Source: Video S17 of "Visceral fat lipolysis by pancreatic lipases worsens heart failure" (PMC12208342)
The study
The authors ask what enzymes made by the pancreas do to fat tissue and to the heart, using patient data and samples, mice, and cultured cells exposed to enzymes and imaged live.

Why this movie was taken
It belongs to a stepwise test of individual enzymes on fat cells. 3T3-L1 cells, a mouse line differentiated in culture into adipocytes, are exposed to honeybee venom phospholipase A2 (HbPLA2) alone, an enzyme that cuts phospholipids, without pancreatic lipase. One panel, showing only the TO-PRO-3 channel (magenta). TO-PRO-3 is a nucleic acid dye that intact cell membranes keep out; the authors use its uptake as a readout of membrane permeability and cell death. Lipid droplets were also stained, but that channel is not shown here. Laser scanning confocal microscope, 20x objective, one image every 3 min; the printed clock (h:min) runs from 00:00 to 07:00. No scale bar.

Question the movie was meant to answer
Does TO-PRO-3 labelling of these cells change during exposure to HbPLA2, and if so, when and in how many cells?

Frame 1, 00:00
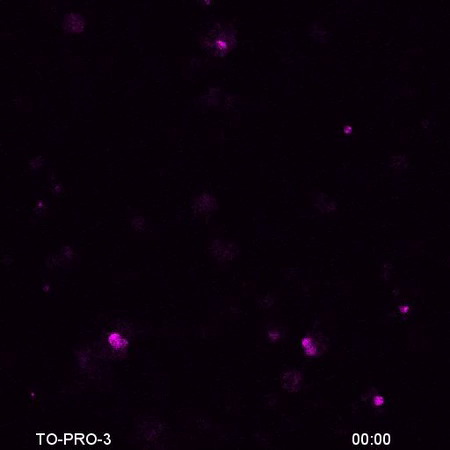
Differentiated 3T3-L1 adipocytes store triglyceride in droplets, enclosed by a plasma membrane that keeps TO-PRO-3 out. When that barrier fails, the dye reaches nucleic acids and becomes strongly fluorescent, mainly in the nucleus, so an intact cell is almost invisible here. HbPLA2 attacks the barrier's own material: it is known to cut the sn-2 fatty acid from phospholipids, leaving a lysophospholipid. Enough of these products can loosen a bilayer, but living cells can re-esterify or remove them, and well-packed membranes often resist secreted PLA2s. The droplet triglyceride is not its substrate, and no pancreatic lipase is present to digest it. The experiment therefore asks whether phospholipid cleavage alone can permeabilise fat cells.

At 00:00 most cells in the field are presumably still sealed, since only about half a dozen bright, compact bodies stand out. Several are small or two-lobed, as expected of condensed or fragmenting nuclei, so these cells were probably dead or dying before recording began, a common background in such cultures. Fainter, rounded patches may be cells with slight dye entry, or dead cells and debris out of focus. Because unlabelled cells cannot be counted, this frame gives a baseline number of labelled bodies, not a fraction dead.

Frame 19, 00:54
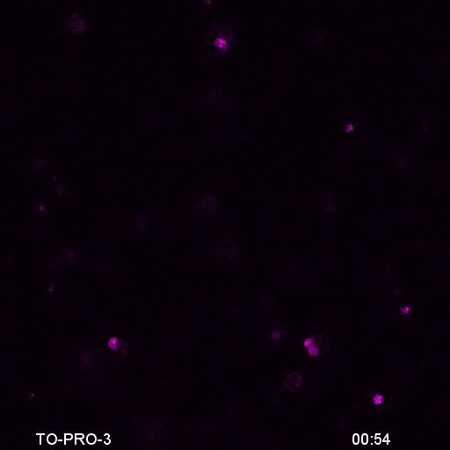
In the first 54 minutes with HbPLA2, no further cells lose their barrier to TO-PRO-3: the same half-dozen bright bodies are labelled and no new nucleus lights up. Any phospholipid cleavage so far has not opened the membrane enough for detectable dye entry, perhaps because the packed outer leaflet limits the enzyme's access or because the cells repair the damage. This signal cannot show how much cleavage has occurred.

The already labelled cells change only slightly. In the two-lobed body at lower left, one lobe fades steadily while the other stays bright. Its neighbours do not fade alike, so bleaching alone is unlikely; that dead cell may be losing nucleic acid, or the lobe may be leaving the focal plane. The faint patches do not brighten into nuclei, so they give no sign of cells progressively filling with dye. Most labelled bodies dim together and partly recover, which suggests focus drift rather than resealing.

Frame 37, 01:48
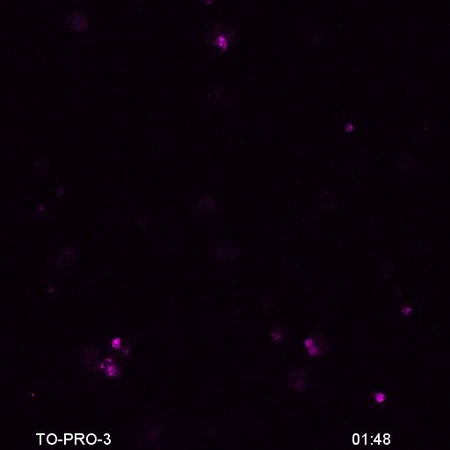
One more cell becomes permeable to TO-PRO-3, while the rest of the culture still excludes the dye. Beside one of the two-lobed dead cells, a site with no label at 01:18 carries a labelled mass at 01:21. It brightens further by 01:30 and then holds roughly steady, so the barrier failed within minutes and the dye then approached saturation.

The label soon resolves into one large mass with smaller pieces alongside. In the study's merged view of the same field, these pieces lie over lipid droplets in a thick clump of cells, and the largest fills the outline of a single droplet. A nucleus seen through overlying droplets could look divided like this. So could chromatin that had broken up before the membrane opened, as in late apoptosis passing into secondary necrosis, and the movie cannot separate the two. A dead cell settling into the focal plane is less likely, because the surrounding droplets hold their positions.

One event in 54 minutes, with no spread to other neighbours, fits background death as well as an effect of HbPLA2. Phospholipid cleavage is not yet permeabilising these adipocytes as a population.

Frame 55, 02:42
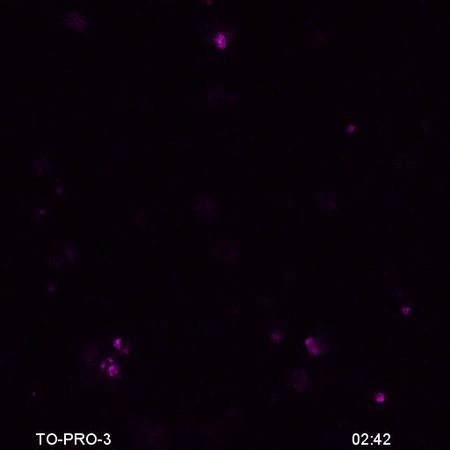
No further adipocyte becomes permeable to TO-PRO-3 between 01:48 and 02:42. The bright bodies are the same ones, and none of the faint patches sharpens into a labelled nucleus. The cell that opened around 01:21 therefore remains an isolated event, which makes background death a likelier cause. If HbPLA2 were steadily weakening every membrane, more failures should have followed, although a slow build-up of lysophospholipid and fatty acid below the permeabilising threshold would look the same so far.

That cell keeps its label in separate pieces, so it has not resealed and expelled the dye. The lasting pattern suits either broken chromatin or a whole nucleus lying among droplets that divide its signal, since the droplets over it also stay in place; late apoptosis is therefore possible but not established. In the other two-lobed dead cell, the lobes become less distinct and slightly dimmer, probably as the remnant loosens or turns, since its membrane was already open.

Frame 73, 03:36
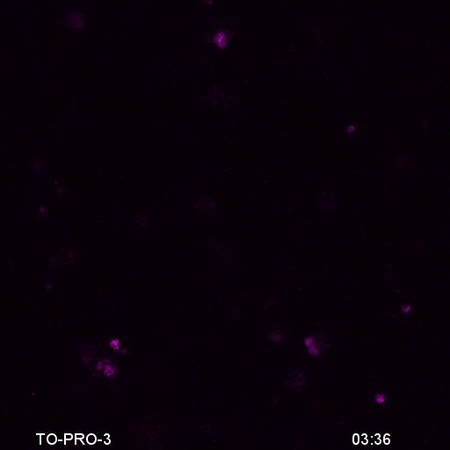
Halfway through the recording, the adipocytes still hold their barrier against TO-PRO-3. No new nucleus lights up between 02:42 and 03:36, and the faint patches stay faint or dim slightly. More than two hours have now passed since the single failure at about 01:21, with no successor. Isolated background death therefore explains that event better than progressive damage by HbPLA2. Living cells may be re-esterifying or shedding the cleavage products, or little cleavage may be occurring; dye exclusion cannot tell these apart.

Only already dead cells change. In the cell that opened at 01:21, the separate fragments blur into a softer, dimmer mass, probably as the remnant loosens or tilts. Beside it, the weaker lobe of the older dead cell fades almost away while its partner stays bright, consistent with gradual loss or displacement of that fragment. Both remnants shift slightly the same way while distant ones hold position, perhaps carried by unlabelled cells beneath them.

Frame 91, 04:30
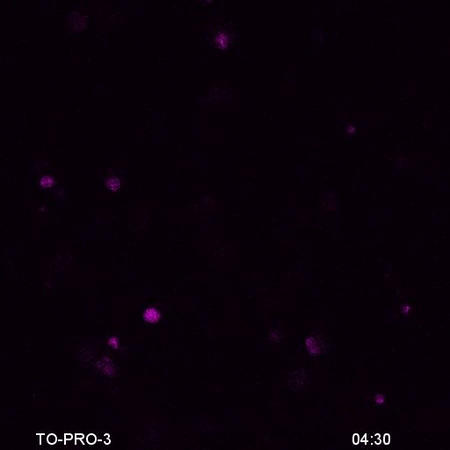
Three more cells lose their barrier to TO-PRO-3, ending more than two quiet hours. They label at 03:57, 04:18 and 04:30, each going from undetectable to clearly labelled within one 3-min interval, so the barrier fails abruptly, cell by cell; the first brightens further by 04:00 and then holds. In the study's merged view of the same field, the first is a spindle-shaped adipocyte whose outline vanishes as its nucleus labels, while its droplets stay clustered beside the nucleus.

Unlike the divided label of 01:21, these are single, finely mottled nuclei, the second distinctly oval, so the membrane probably opened around a whole nucleus, as in primary necrosis. The first keeps a slightly oval shape but loses about a quarter of its area between 04:00 and 04:30, consistent with shrinkage after permeabilisation.

My earlier preference for background death alone is now weaker: the clustered timing could mean that some cells have crossed a threshold of lysophospholipid and fatty acid build-up. However, the three are well separated, few in number, and chance clustering remains possible without an enzyme-free control. No population-wide permeabilisation has occurred.

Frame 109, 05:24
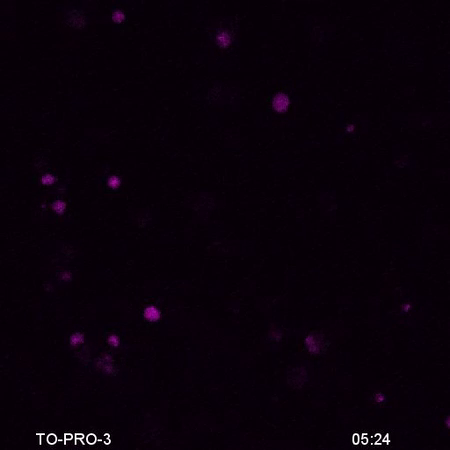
Barrier failure among the adipocytes is accelerating. Five more nuclei label clearly with TO-PRO-3, one of them cut by the field edge, and a sixth labels faintly. The first appears by 04:39, the next between 04:57 and 05:06, then three (including the faint one) by 05:15 and the edge one by 05:24. With the three around 04:30, that makes about nine in 90 minutes, against one in nearly four hours before. Chance clustering of background death now looks less likely. Such a lag would fit slow build-up of lysophospholipid and fatty acid, or exhausted membrane repair, but culture stress could also act late.

Two newly labelled cells lie beside already permeable ones, while others are isolated, so there is no clear spreading front. The newest large nucleus is smooth and slightly oval, whereas the one caught at 04:30 became smaller and brighter within nine minutes, supporting shrinkage after opening. All the recently labelled cells keep the dye, so none shows recovery. The number remains small, and the fraction dead is unknown.

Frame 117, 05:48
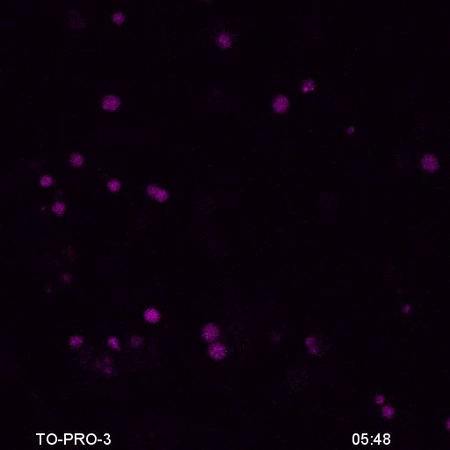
Barrier failure is now accelerating sharply: seven more sites label clearly with TO-PRO-3 in 24 minutes and an eighth faintly, against six in the previous 54. One opens by 05:27, one by 05:30, a third begins at 05:33, others label by 05:39 and 05:42, and a close pair of nuclei, a lone nucleus and the faint one by 05:48. Delayed, still-quickening loss across the field strengthens the case for cells approaching a shared threshold, probably of accumulated phospholipid cleavage products or failing repair. Late culture stress remains possible without an enzyme-free control.

Individual membranes fail within minutes. One site goes from a faint smudge at 05:33 to two touching lobes at 05:36; in the merged view of the same field one lobe lies over a lipid droplet of a single outlined cell, so it may be one nucleus partly seen through the droplet rather than two. The pair of 05:48 is different: both round nuclei appear together inside one broad, flat cell with few droplets, so that cell is probably binucleate. Isolated failures elsewhere still argue against a spreading front. Most new nuclei are large and round, consistent with primary necrosis. The first is small with a bright spot, which also overlies a droplet and so need not be condensed chromatin. All keep the dye, so none reseals detectably.

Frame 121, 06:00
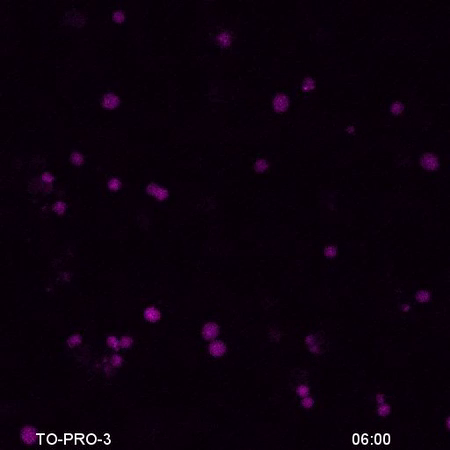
Barrier failure spreads further and quickens again: seven more sites label with TO-PRO-3 in 12 minutes, against seven clear sites in the previous 24. A touching pair of bodies and a lone nucleus open by 05:51, none by 05:54, four separate sites by 05:57, and a large nucleus near the field edge by 06:00. Nearly all go from undetectable to clearly labelled within one 3-min interval, so gradual damage, if that is the cause, ends in abrupt rupture or pore opening. The sites are scattered, which still favours many cells nearing a similar limit over a wave passing between neighbours.

The faint nucleus of 05:48 brightens by 05:51 and shifts against an older dead cell. In the merged view of the same field its rounded adipocyte loses its outline and its droplets spread, which probably displaces the nucleus. The new touching pair belongs to a single outlined adipocyte, but one of the two bodies lies over a lipid droplet, so this could be two nuclei or one nucleus divided by the droplet. Elsewhere, a small body labelled since the start dims slightly as the nucleus that opened beside it at 05:48 settles against it; the older body was already dead, so this is not resealing.

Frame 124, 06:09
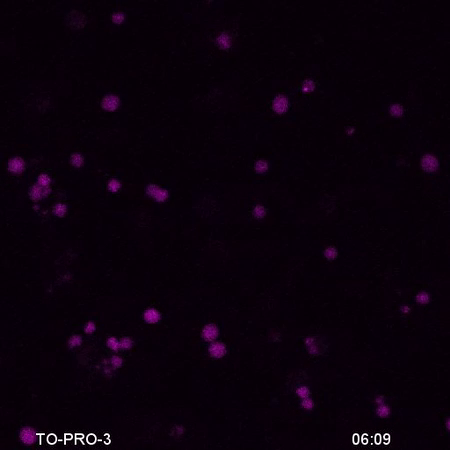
Barrier failure among the adipocytes continues at about the previous pace, no longer clearly quickening. Four more sites label clearly with TO-PRO-3 and a fifth faintly, all by 06:03, with no convincing new site by 06:06 or 06:09. Each opens within one 3-min interval. They lie far apart, so this burst may be chance clustering among cells close to the same limit rather than a signal passed between them. Established nuclei barely change in brightness, making a focus shift an unlikely cause.

The failures are not all alike. One exposes a large, round nucleus near the field edge, consistent with primary necrosis. Another turns a faint smudge beside an already permeable nucleus into a lobed mass with a small new satellite, probably fragmented chromatin, overlapping nuclei or one nucleus divided by droplets; a second speck beneath it was already there. That older nucleus shifts slightly as its neighbour labels, perhaps displaced by the collapsing cell. The clearly labelled newcomers keep the dye, so again there is no detectable resealing.

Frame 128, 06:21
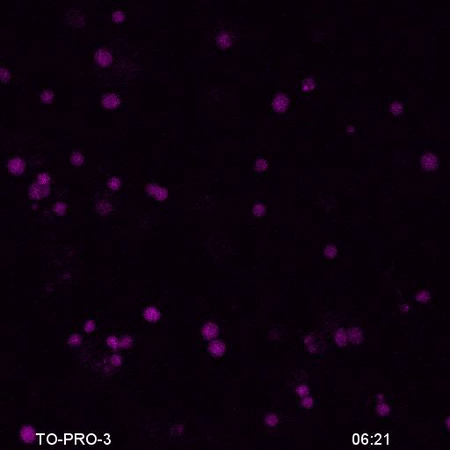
Adipocytes keep losing their barrier to TO-PRO-3 at about the recent pace: five more sites label clearly in 12 minutes, six nuclei in all, plus one faintly. A lone nucleus opens by 06:12, and another at the field edge is faint then and clear by 06:15. None follows by 06:18, then three clear sites and the faint one appear by 06:21, including a touching pair. These sites are far apart and established nuclei hold their brightness, so again there is no sign of a spreading front or a focus jump. The sustained rate still fits many cells nearing a similar limit of membrane damage, although no enzyme-free control is shown.

In the merged view of the same field, the pair lies inside one outlined cell without large droplets, and the outline fades as both nuclei label. This is therefore probably one binucleate, poorly fat-filled cell, so failure is not confined to well-filled adipocytes. The pair has a dim haze over the rest of that cell, and the large lone nucleus opening at 06:21 has one on one side, probably dye on cytoplasmic RNA around an off-centre nucleus. Most newly labelled nuclei are round and whole, favouring primary necrosis, and none reseals detectably.

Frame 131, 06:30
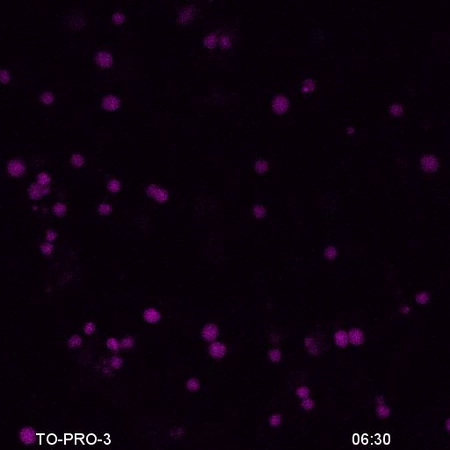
Adipocytes go on losing their barrier to TO-PRO-3 at the recent pace or slightly faster: five more sites, six nuclei in all, label in nine minutes. A close pair begins by 06:24 and brightens by 06:27, when two lone nuclei also open, and two more sites follow by 06:30. One of these last lies beside an already permeable nucleus and could be a neighbour or a second nucleus moving into focus. The others are scattered, so there is still no spreading front.

What follows the opening is now clearer. The broad, faint nucleus of 06:21 is smaller and brighter by 06:24, supporting shrinkage as the dye binds. The haze beside the large nucleus and around the pair that opened at 06:21 fades while those nuclei stay labelled. If it was dye on cytoplasmic RNA, that RNA is probably leaking out or being degraded, whereas DNA retains the dye. Again, no nucleus shows detectable resealing.

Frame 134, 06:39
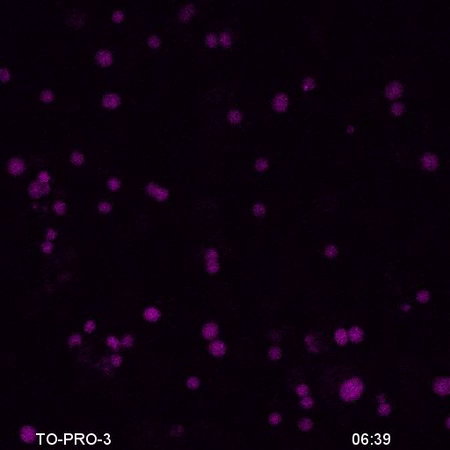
Adipocytes now lose their barrier to TO-PRO-3 slightly faster: seven more sites, eight nuclei in all, label in nine minutes, against five sites in the previous nine. One opens by 06:33, two by 06:36 and four by 06:39, including a close pair that is probably one binucleate cell or two neighbours. One newcomer adjoins an already permeable nucleus, but the others are scattered, which still suits many cells nearing a similar limit of membrane damage better than a spreading front.

The largest new nucleus goes from undetectable to bright in one interval. It is smooth and oval with a faint haze on one side, probably dye on cytoplasmic RNA, so this looks like primary necrosis around a whole nucleus. In the merged view of the same field it belongs to a broad, flat cell ringed by small lipid droplets, so it is a fat-storing cell rather than an undifferentiated one; its size could reflect spreading, swelling or extra DNA. Around the large nucleus that opened at 06:21, the haze has almost gone while the nucleus stays labelled, supporting RNA loss after permeabilisation. No cell reseals detectably.

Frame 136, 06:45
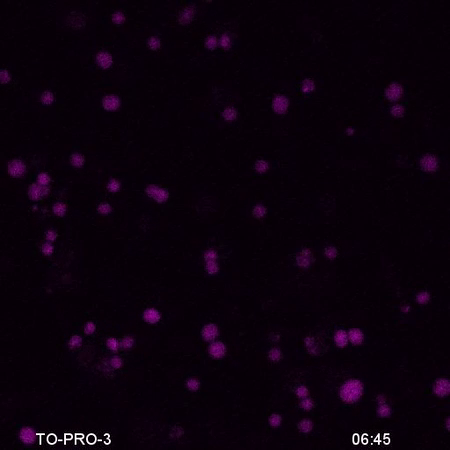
Barrier failure among the adipocytes slows for the moment: only one more site labels clearly with TO-PRO-3 in six minutes, against seven in the previous nine. Similar lulls of a few minutes have come and gone, so this need not mean that the vulnerable cells are running out or recovering. The newcomer, undetectable at 06:42, appears by 06:45 near an already permeable nucleus. It is broad, mottled and still dim, so it was probably caught while filling, and may be one uneven nucleus or two overlapping ones.

Permeable cells keep changing. The very large nucleus that opened by 06:39 keeps its size and oval shape while its faint haze fades, consistent with loss of cytoplasmic RNA but not with any quick shrinkage. A lone nucleus that opened by 06:39 shifts against its neighbours, mostly by 06:42; in the merged view of the same field its adipocyte has lost its outline and the freed droplets have moved, so the nucleus was probably carried by the collapsing contents. More than fifty labelled bodies now replace the initial half-dozen, with no detectable resealing, although the fraction dead remains unknown.

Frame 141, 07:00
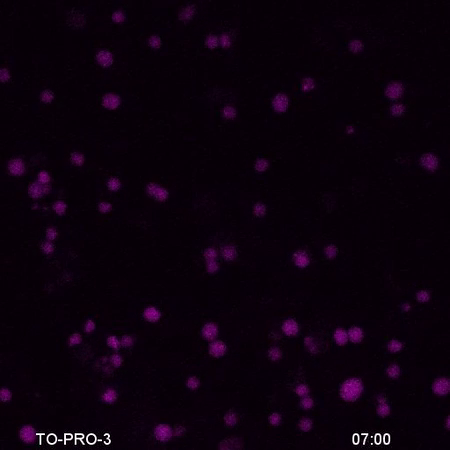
Adipocytes keep losing their barrier to TO-PRO-3 until recording stops: nine more sites label clearly in 15 minutes, with a broad, faint tenth at the field edge. One opens by 06:48, four by 06:51, one by 06:54, none by 06:57 and three clear ones by 07:00, so the 06:45 slowdown was only a lull. The sites remain scattered, and none reseals detectably.

The mottled nucleus of 06:45 brightens and becomes compact by 06:51, which favours a single nucleus filling and condensing. Another site is a broad haze at 06:48 and a compact nucleus by 06:51, the same sequence from first dye entry to DNA labelling.

Overall, labelled bodies rise from about half a dozen to more than sixty, mostly after four hours and without a plateau. Delayed build-up of phospholipid cleavage products beyond repair could explain this without pancreatic lipase. However, without an enzyme-free control or total cell count, this movie alone establishes neither cause nor fraction dead.

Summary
The plasma membrane of an adipocyte keeps TO-PRO-3 out. HbPLA2 is known to cut membrane phospholipids into lysophospholipids and free fatty acids, which can loosen the bilayer if repair fails to keep up. At 00:00 about half a dozen bright, mostly condensed bodies marked cells probably already dead. For almost four hours the barrier held elsewhere, apart from one site that opened at 01:21. Three whole nuclei labelled at 03:57, 04:18 and 04:30. Losses then accelerated, most sharply between 05:24 and 06:00, and continued in bursts until 07:00, when more than sixty bodies were labelled.

Each membrane failed abruptly, usually within one or two intervals, and no nucleus detectably resealed. New failures lay no closer to recent ones than chance would put them, so there was no spreading front. Most of the later nuclei were whole rather than fragmented, which favours primary necrosis. The study's merged view of the same field shows cell outlines vanishing as nuclei label, while the lipid droplets stay behind as bare clusters, as expected from an enzyme that does not digest triglyceride. The long lag suggests slow damage reaching a limit at different times in different cells, but phospholipid cleavage was not measured.

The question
Yes, TO-PRO-3 labelling increases, late and then strongly. Labelled bodies go from about half a dozen bright ones at 00:00 to only slightly more at 03:36, over twenty-five at 05:48, nearly fifty at 06:30 and more than sixty at 07:00, with no plateau. The movie answers clearly whether and when labelling changes; the frames at 03:36, 05:48 and 07:00 show it best. It answers "how many" only partly, because unlabelled cells are invisible here and paired nuclei may belong to one cell. The merged view still shows roughly two dozen outlined, droplet-bearing cells at 07:00, so loss is large but incomplete. This movie cannot by itself attribute the change to HbPLA2. The study's untreated 3T3-L1 movie gains only about two small labelled sites, near 06:45, and its cells mostly keep their outlines. That makes late culture stress alone unlikely, although it is a separate field with dimmer display.

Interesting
1. Touching nuclei sometimes label within the same interval. In the merged view the pairs of 05:48 and 06:21 each lie inside one cell outline, so I favour binucleate cells for these, with moderate to high confidence; binucleate 3T3-L1 adipocytes are known (PMC5407891). Other doublets, such as those of 05:36 and 05:51, partly overlie a droplet and may be one nucleus. A membrane stain and Z-stacks would decide.

2. Cells fail hours apart, and their nuclei differ in size; one that opened by 06:39 is far larger than most and belongs to a flat cell ringed by small droplets. Both well-filled and droplet-poor cells fail, so lipid content alone does not decide the outcome. Differentiation, DNA content or repair capacity may set vulnerability, but this is a guess. Matching failure time to droplet load, an adipocyte marker and DNA content would test it.

3. Some newly opened cells show a dim haze beside the nucleus that fades within about ten minutes, as around 06:21–06:30, while the nucleus keeps its label. This could be dye on cytoplasmic RNA that then leaks or degrades. Some nuclei also shrink after opening, but the largest does not. Confidence is moderate, since some haze may be out-of-focus light. Z-stacks, an RNA stain, RNase treatment of permeabilised cells and a live DNA marker would separate these explanations.

